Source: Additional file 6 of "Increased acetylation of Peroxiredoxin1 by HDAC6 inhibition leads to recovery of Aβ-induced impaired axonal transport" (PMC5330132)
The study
The authors culture primary hippocampal neurons from embryonic day 18 Sprague-Dawley rats in microfluidic chambers, treat them with Aβ1-42, a peptide linked to Alzheimer's disease, and study reactive oxygen species (ROS), calcium and the movement of mitochondria in axons.

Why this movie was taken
It shows example axons for the transport measurements. Neurons were transfected with pDsRed2-Mito, which labels mitochondria (white on black here). Six stacked panels, labelled at left, from top to bottom: Veh (vehicle), Trolox, BAPTA, Aβ, Aβ+Trolox, Aβ+BAPTA. Trolox (200 µM) is an ROS inhibitor; BAPTA (2 µM) is an intracellular calcium chelator. In the combined treatments, either was given 1 h before Aβ (2 µM, 24 h). Live imaging was at 1 s intervals for 2 min per recording, according to the methods; no clock is printed. The picture is black apart from the labels at the end of the file. Which end of each axon faces the cell body is not stated. Scale bars 10 µm.

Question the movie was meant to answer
How do mitochondria move along the axon in each of the six conditions, and does the movement differ between them?

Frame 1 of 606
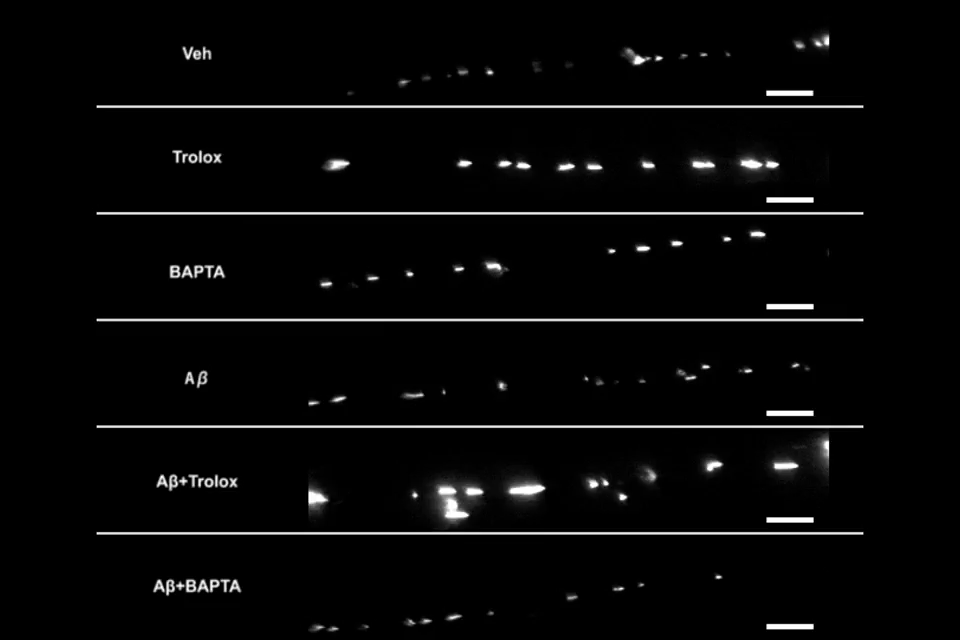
Each panel shows a stretch of hippocampal axon roughly 110 µm long, in which only the mitochondria are visible because pDsRed2-Mito fills their matrix; the axon and its microtubules are dark. Mitochondria supply ATP and buffer calcium far from the cell body. In axons generally, kinesin-1 carries them outward and dynein carries them back, both coupled through Miro and TRAK adaptors, while many others stay docked, for instance by syntaphilin. Calcium binding to Miro can halt them, and ROS can also suppress transport. The experiment therefore asks whether Aβ alters this traffic, and whether blocking ROS with Trolox or chelating calcium with BAPTA beforehand preserves it.

At the start, all six axons hold separate mitochondria strung in a line, mostly short rods or dots about 1–4 µm long with wide gaps between them, as expected of axons. After 24 h, the Aβ-treated axon still has a spaced population, including elongated mitochondria, so it has not been emptied of them. The larger bodies in Aβ+Trolox may be clusters or neighbouring neurites, but strong signal there exaggerates size. One still cannot separate docked from travelling mitochondria, and without known axon polarity, later movement cannot be called anterograde or retrograde.

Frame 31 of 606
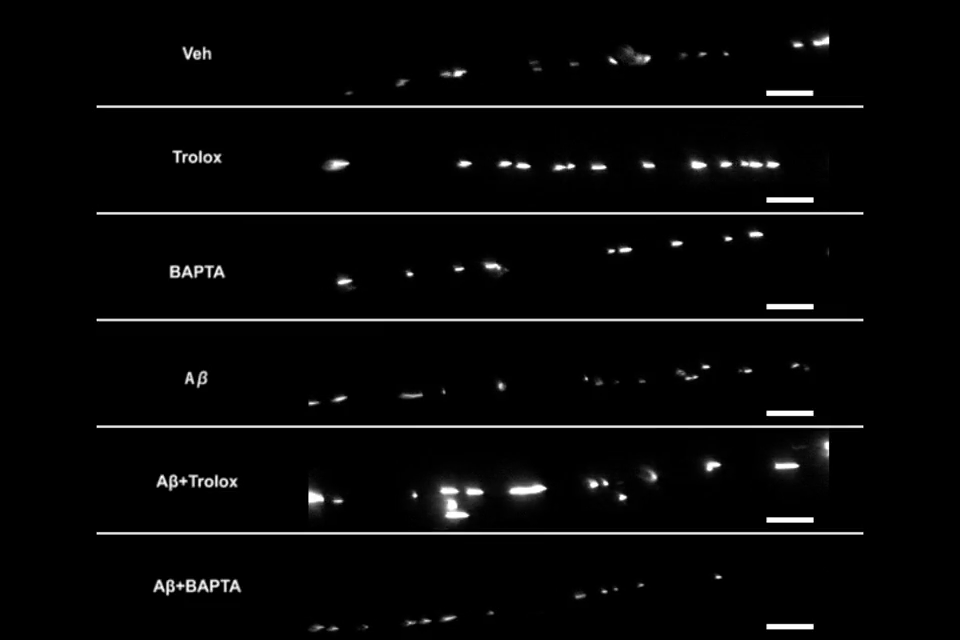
Mitochondria in the three axons without Aβ are already being transported, while those in the Aβ axon stay in place. In the vehicle axon, two mitochondria run about 6–7 µm in the same direction, one from a bright body and one past a stationary neighbour, so a parked organelle does not block the track; a dimmer one moves about 4–5 µm the opposite way. In BAPTA, two mitochondria converge from opposite sides and end up overlapping; a third closes about half the gap to a still neighbour, slowing as it nears. Opposite movement in one axon points to active motors, probably kinesin and dynein, rather than drift. In Trolox, a tight group separates as one member leaves. Contact here cannot be told from fusion, nor separation from fission.

The Aβ mitochondria only jitter, consistent with anchoring or inactive motors. In Aβ+Trolox, a small mitochondrion emerges from the large body at the axon's edge and then nearly stops. In Aβ+BAPTA one mitochondrion leaves its partner and travels about 4 µm, while two others shift 1–2 µm. This is limited movement, still too brief to call rescue.

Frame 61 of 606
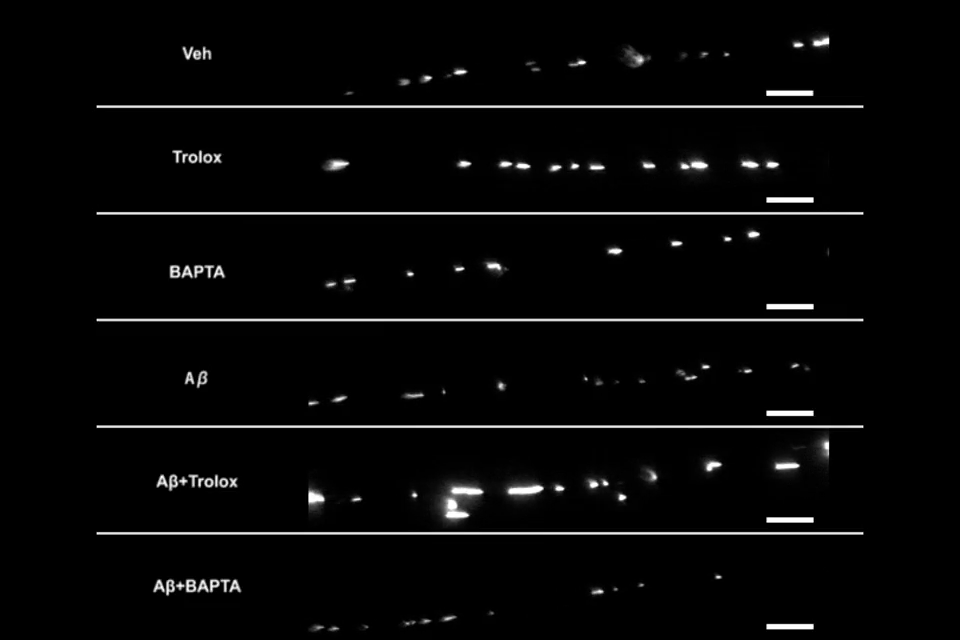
Both drug-pretreated Aβ axons now show directed transport, whereas mitochondria in the Aβ-only axon still only jitter. With Aβ+Trolox, the mitochondrion that had nearly stopped beside the large body resumes and adds about 4 µm; a small one also pulls free of an elongated body, and two neighbours close up. With Aβ+BAPTA, one travels about 4–5 µm to meet a neighbour. This hints that motors remain usable when ROS or calcium is limited, but single axons cannot establish rescue.

The vehicle axon shows unbroken runs rather than stop-and-go traffic: the two mitochondria that were already moving keep the same direction and cover about 7 µm more each, one of them reaching another mitochondrion. At one new image per second this is about 1.1 µm/s, within the motor range. In Trolox, one joins a neighbour while another appears on its far side, suggesting passing or displacement. In BAPTA, one body lengthens and separates into two as another pair merges; fission and fusion remain possible, but so does simple overlap.

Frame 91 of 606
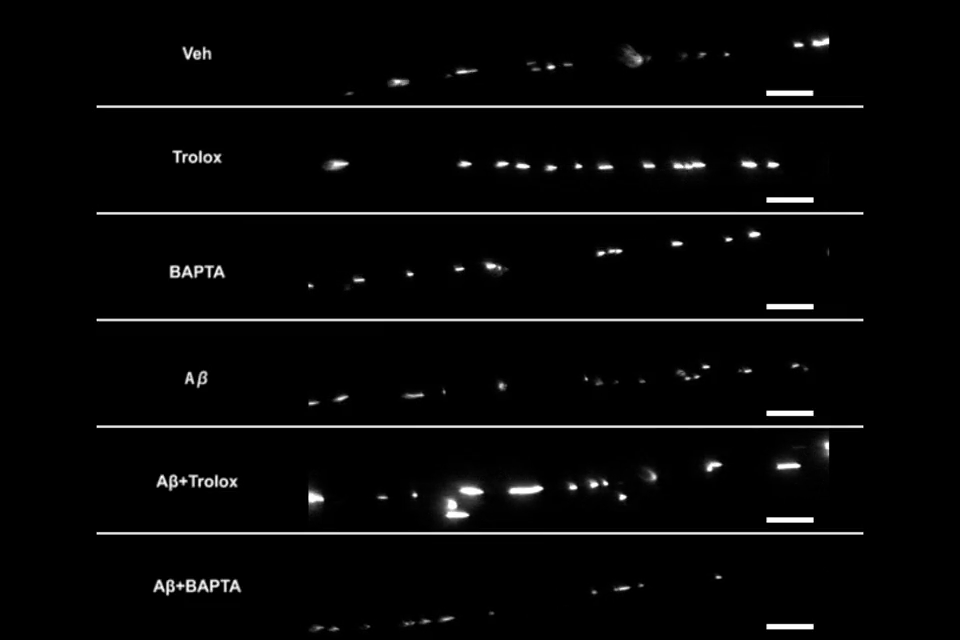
Mitochondria in both pretreated Aβ axons continue directed transport, while the Aβ axon remains almost static. In Aβ+Trolox, the mitochondrion that emerged from the large edge body now runs steadily for about 5–6 µm without pausing; at one new image per second, this is near 1 µm/s, which favours sustained motor pulling over diffusion. Another advances about 3 µm toward a stationary pair. In Aβ+BAPTA, a mitochondrion leaves a smaller companion behind and travels about 5 µm to a neighbour. In Aβ alone, only one body separates into two, about 2 µm apart; this could be fission or two overlapping organelles parting.

Controls keep sorting their cargo: in vehicle, the same two runners continue at an unchanged pace, one now overlapping a parked mitochondrion and the other clearing the neighbour it had reached. In BAPTA, a mitochondrion moves away to the edge of the imaged stretch while its former neighbour shifts the opposite way, and another body divides into two. Trolox movement is limited to short shifts, showing that pausing also occurs without Aβ.

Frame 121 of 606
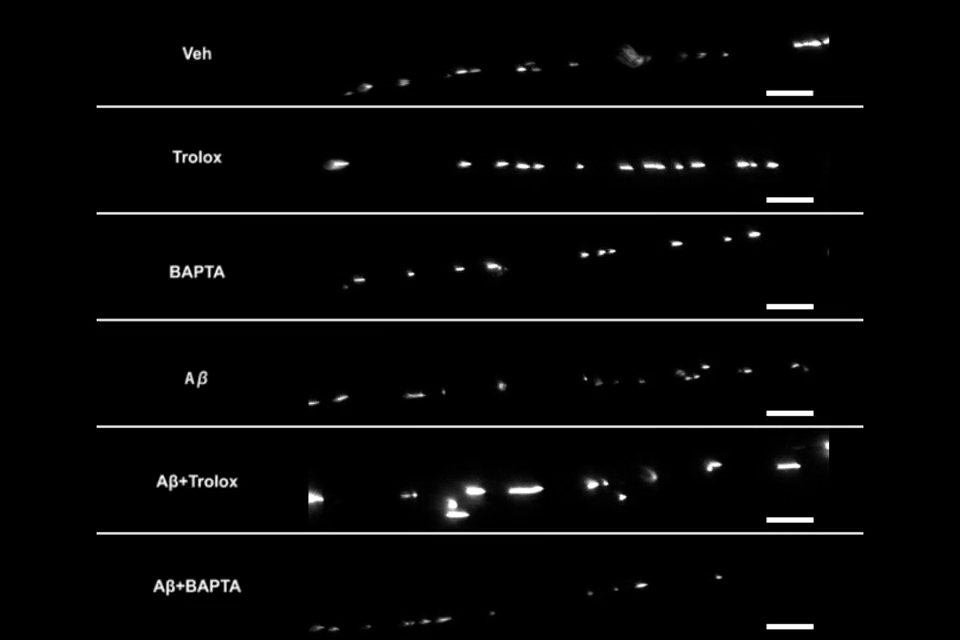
Control axons keep moving mitochondria in both directions. In vehicle, the leading runner emerges from the compact body it had formed with a parked mitochondrion and goes another 6 µm or so, while the second covers about 6 µm past stationary mitochondria; neither changes pace at the neighbour, so this is passing, not fission. The Trolox axon resumes transport, so its earlier quiet was only a pause: one mitochondrion leaves a tight trio as another, on the far side of a still neighbour, advances about 5 µm the opposite way. In BAPTA, one moves off about 3–4 µm, and its former neighbours overlap into one body before separating again.

The Aβ axon still shows no net transport. Its two mitochondria about 2 µm apart draw together and part again, which favours overlap and jitter over fission in the separation noted earlier.

In Aβ+Trolox, the runner covers another 5 µm and slows beside a still mitochondrion; another reaches its pair. In Aβ+BAPTA, one advances about 4 µm and overlaps its neighbour, leaving a small one behind. Slowing beside neighbours may reflect docking or local crowding; the motors probably remain competent.

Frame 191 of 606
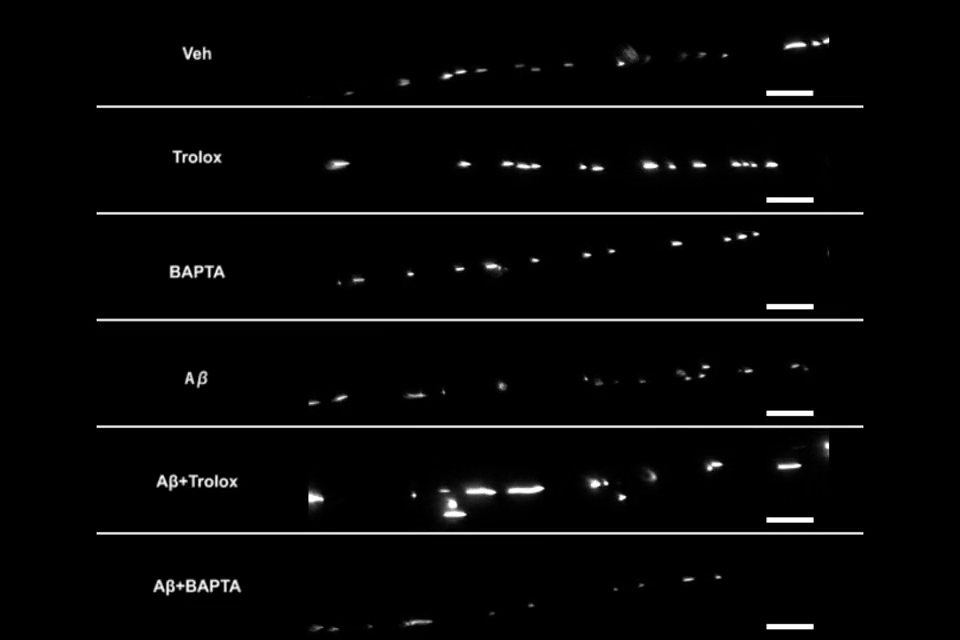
Mitochondria that slow beside neighbours are released and move on in Trolox, BAPTA and the pretreated Aβ axons, so these are pauses rather than permanent docking. In BAPTA, two mitochondria overlap, hesitate, then one leaves on the far side and runs about 10 µm; at one new image per second, that is roughly 1.2 µm/s, typical of motor transport. Trolox shows the same converge-pause-separate sequence, but with similar organelles, passing and exchange of places look alike. In vehicle, parked mitochondria do not even slow the runners: one passes a stationary neighbour and leaves the imaged stretch, having crossed about 40 µm at a steady 1.1 µm/s, and the other covers about 16 µm straight through a parked pair.

Aβ+BAPTA now gives its clearest evidence of motor competence: two mitochondria travel about 10–13 µm in opposite directions, probably using kinesin and dynein, while smaller ones stay put. In Aβ+Trolox, a mitochondrion leaves the stalled pair and advances about 6 µm. The Aβ axon still has only 1–2 µm shifts within one close group, so its immobility increasingly looks like more than a brief pause, though it remains one axon.

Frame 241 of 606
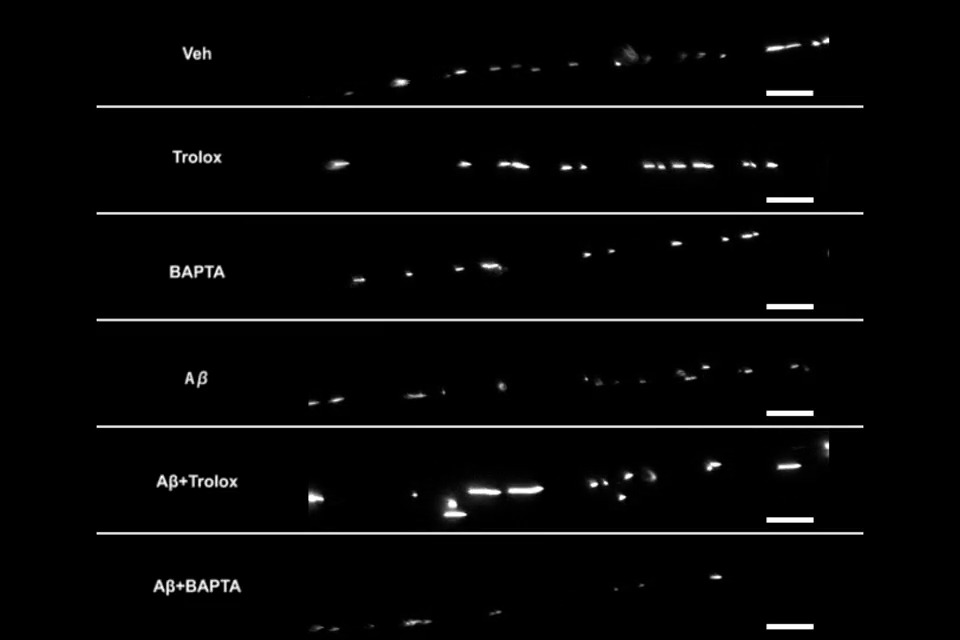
Mitochondria keep reaching and passing one another in every axon except the Aβ one. In BAPTA, the mitochondrion already running continues the same way for about 9 µm to a larger still body and overlaps it, the sustained directed motion expected of a motor. In vehicle, one covers about 10 µm without an evident pause, then merges visually with a parked mitochondrion. In Trolox, one mitochondrion meets a neighbour, overlaps it and emerges on the far side, most simply by passing, although fusion and division cannot be excluded.

The pretreated Aβ axons still move cargo. With Trolox, a small mitochondrion leaves a cluster, passes its neighbour and advances about 6–7 µm. With BAPTA, two travel about 6 and 8 µm in opposite directions, each ending at another mitochondrion.

In the Aβ axon, one member of the close group creeps about 1 µm away from its neighbour, then reverses and jumps about 3 µm back onto it within a second or two. This axon is therefore not completely frozen. Slack in a tether could allow the creep, but a jump this quick looks more like a brief motor pull.

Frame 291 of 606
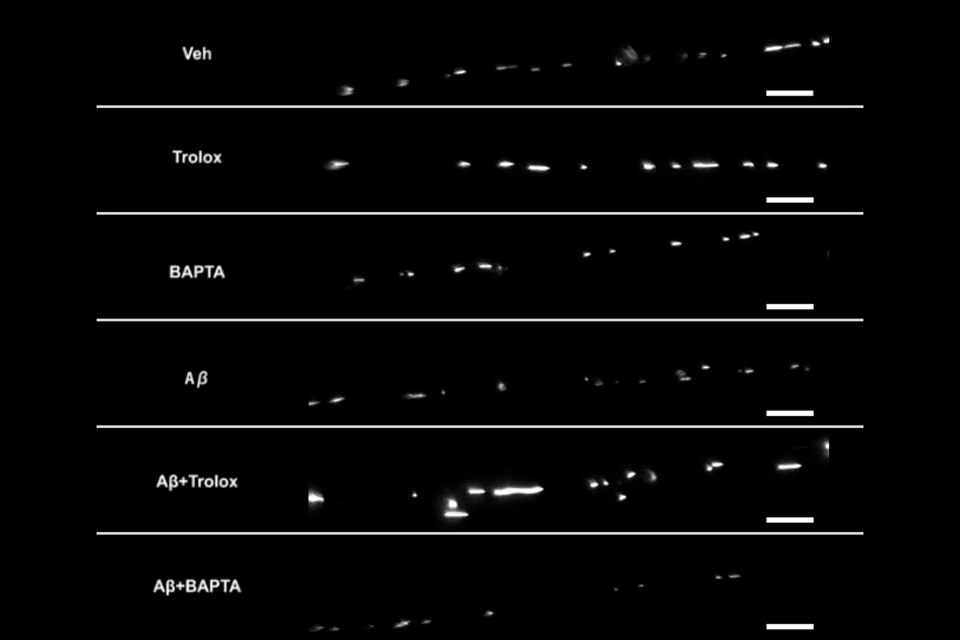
Mitochondria continue long-range transport in all axons except the Aβ one. In vehicle, a compact body resolves into two, and one member runs about 11 µm with no obvious pause to a faint neighbour; at one new image per second, this is about 1.1 µm/s, consistent with sustained motor pulling. In BAPTA, a small mitochondrion travels about 9 µm from one neighbour to the next, while another leaves the larger body and stops 5–6 µm away. In Trolox, two mitochondria converge from opposite sides, another pair overlaps and reopens, and a newcomer enters the imaged stretch.

In Aβ+Trolox, part of an elongated body detaches and joins the next within a few micrometres. This resembles fission followed by fusion, but overlapping organelles sliding apart would look the same. In Aβ+BAPTA, two bodies each separate and members shift about 2–3 µm, less than its earlier runs.

In the Aβ axon, the displaced mitochondrion keeps going past its neighbour. Together with the earlier jump, it covers about 7 µm in roughly 5 s, over 1 µm/s, then drifts about 1.5 µm back. That speed favours a motor pulling it, so at least one Aβ mitochondrion can still engage transport but does not sustain it; all the others stay within about 1 µm.

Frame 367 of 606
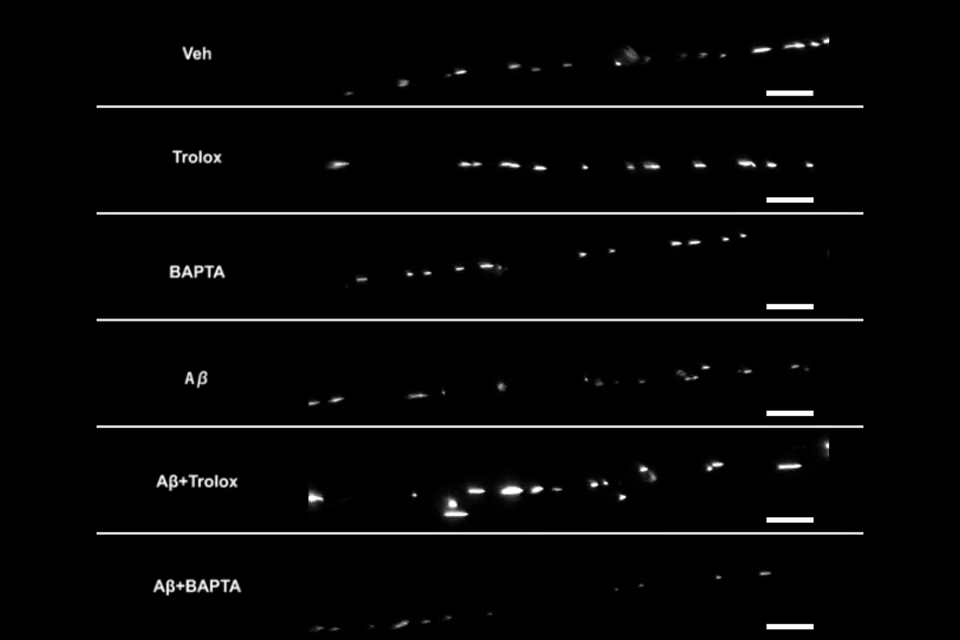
Mitochondria that looked like single bodies keep releasing members that travel on, in every axon except Aβ. With Aβ+BAPTA, one leaves a companion and runs about 6–7 µm, while another peels off a bright body and travels about 9 µm the opposite way. The remnant is much dimmer, suggesting two overlapping organelles. With Aβ+Trolox, the roughly 10 µm elongated body shortens as two smaller mitochondria separate in sequence from one end; this is either fission or a packed row unstacking.

In BAPTA, a larger mitochondrion overlaps a small neighbour, pauses, then emerges beyond it, having covered about 11 µm. The small one stays in place, so their sizes favour passing over fusion and division. In Trolox, mitochondria move between neighbours like a relay, and others go the opposite way. In vehicle, the second long-distance runner clears its partner and leaves the imaged stretch, having crossed about 70 µm at a steady pace, while a large mitochondrion at the other end advances about 5 µm and then turns back, as when opposing motors compete.

In the Aβ axon, the displaced mitochondrion slides back about 2–3 µm past its neighbour to roughly where it began, so its excursion leaves almost no net transport.

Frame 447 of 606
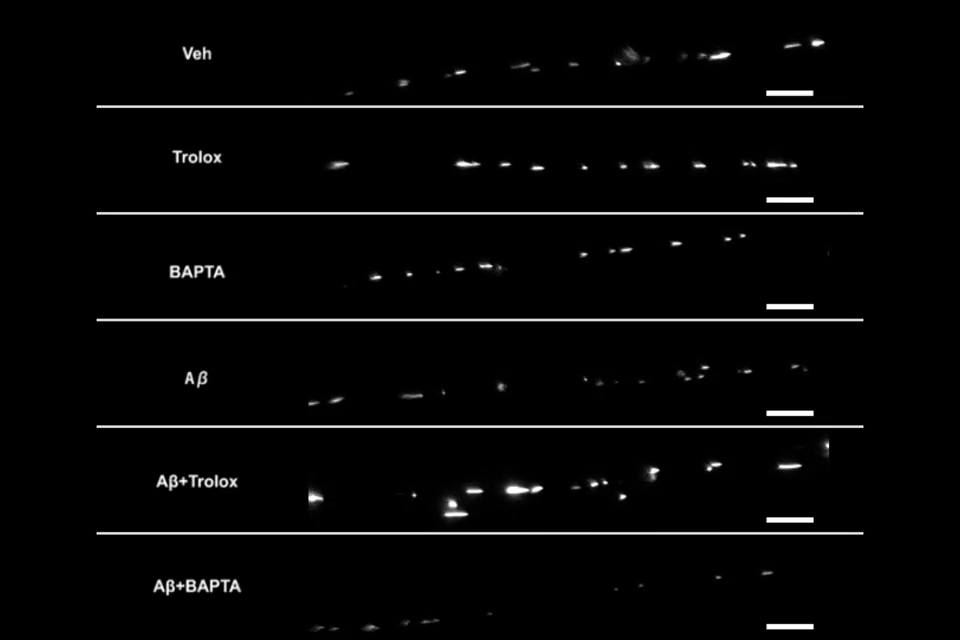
Motors keep redistributing mitochondria in the drug-treated and vehicle axons, and runs often end at another mitochondrion. In BAPTA, two overlap and pause, then one travels about 10 µm, slowing until it stops beside a small neighbour; a similar partner remains, so passing and exchange of places look alike. In vehicle, two mitochondria start from separate places, travel the same way for about 9 and 17 µm, and come together beside a small parked one. The second catches the first, so their meeting could reflect a local stopping cue, crowding, or simply different speeds. Trolox mitochondria converge, separate and regroup over a few micrometres.

In Aβ+Trolox, a small mitochondrion advances about 4 µm toward a close pair, while most larger bodies barely move. In Aβ+BAPTA, a bright mitochondrion shifts about 6 µm onto a dim one, and another moves 2–3 µm. These are modest runs, but still directed.

In the Aβ axon, the close pair reopens to roughly 3 µm and an elongated mitochondrion slides about 1 µm. Short excursions without a sustained run still fit tethering or weak motor engagement.

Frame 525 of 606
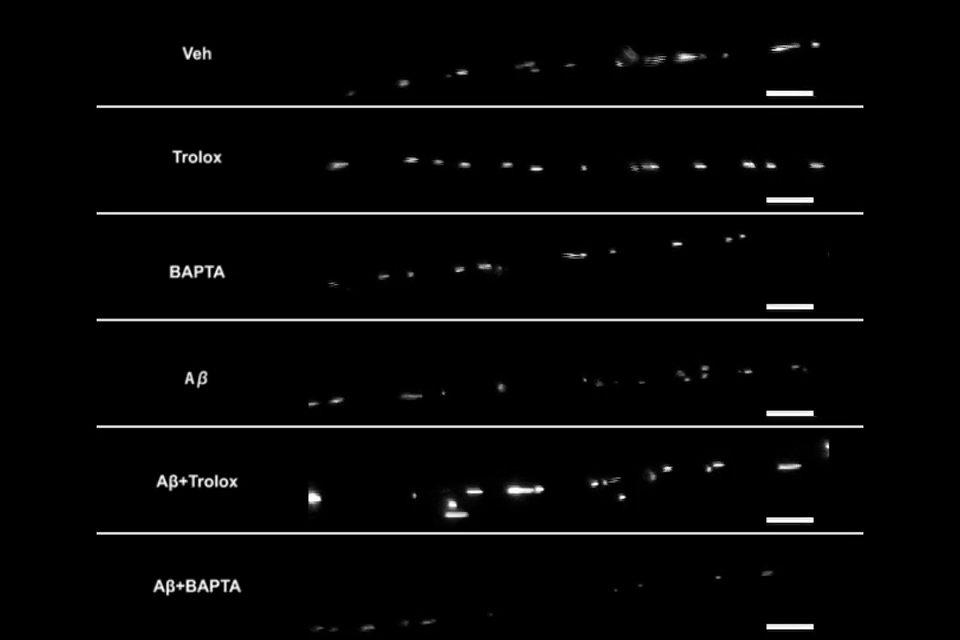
Motors in the axons without Aβ are breaking up clusters of mitochondria and sending their members off separately. In Trolox, two leave one compact body in sequence, the leader covering about 11 µm and slowing at the end, while another runs about 7 µm the opposite way elsewhere. In BAPTA, a larger mitochondrion passes a small one that stays put, overlaps the next neighbour and seems to be emerging beyond it, where blending of successive images exaggerates its length. Here too, the size difference favours passing over fusion and division. In vehicle, the pair that had come together separates: a dimmer member runs about 14 µm ahead and the bright body follows for about 8 µm, leaving a small mitochondrion behind.

In Aβ+Trolox, a bright member moves about 3 µm off a body, leaving a dimmer remnant, and a small mitochondrion enters a close pair, pauses and emerges beyond it, about 8 µm from where it started. Aβ+BAPTA shows shifts of only about 1 µm, now resembling Aβ alone; its earlier long runs make a pause more likely than lost motor function. Aβ mitochondria still move less than about 1 µm.

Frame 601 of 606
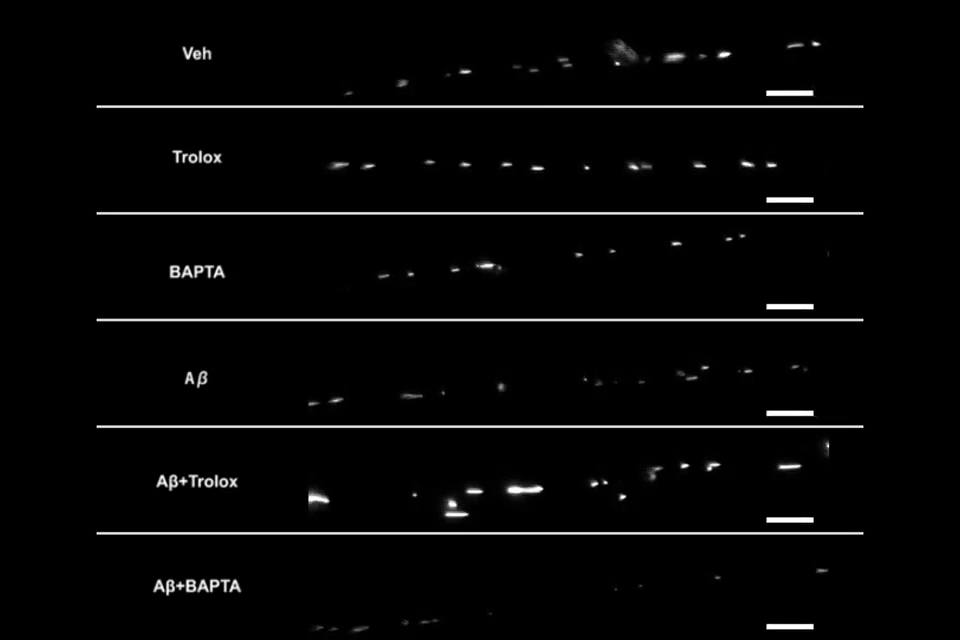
Motors again carry mitochondria over long distances in every axon except the Aβ one. In BAPTA, the larger mitochondrion clears its overlapped neighbour, which stays put, and runs about 17 µm at near-constant speed, roughly 1.2 µm/s at one new image per second, before overlapping a larger body. In vehicle, one runs about 11 µm while another travels about 7 µm the opposite way. In Trolox, one advances about 9 µm, and a bright organelle apparently changes sides with its dim neighbour, suggesting passing.

Aβ+BAPTA confirms that its quiet was a pause: a mitochondrion waits, runs about 12 µm, then slows. In Aβ+Trolox, a small one travels about 8–9 µm to join a neighbour and another moves about 4 µm, while large bodies stay.

In Aβ, the one restless mitochondrion retreats nearly 4 µm onto its neighbour within about 3 s, then creeps back 1 µm, again a quick pull that is not sustained. These example axons fit Aβ suppressing transport through ROS and calcium, although Miro, motors and anchors were not observed, and one axon per condition cannot establish rescue.

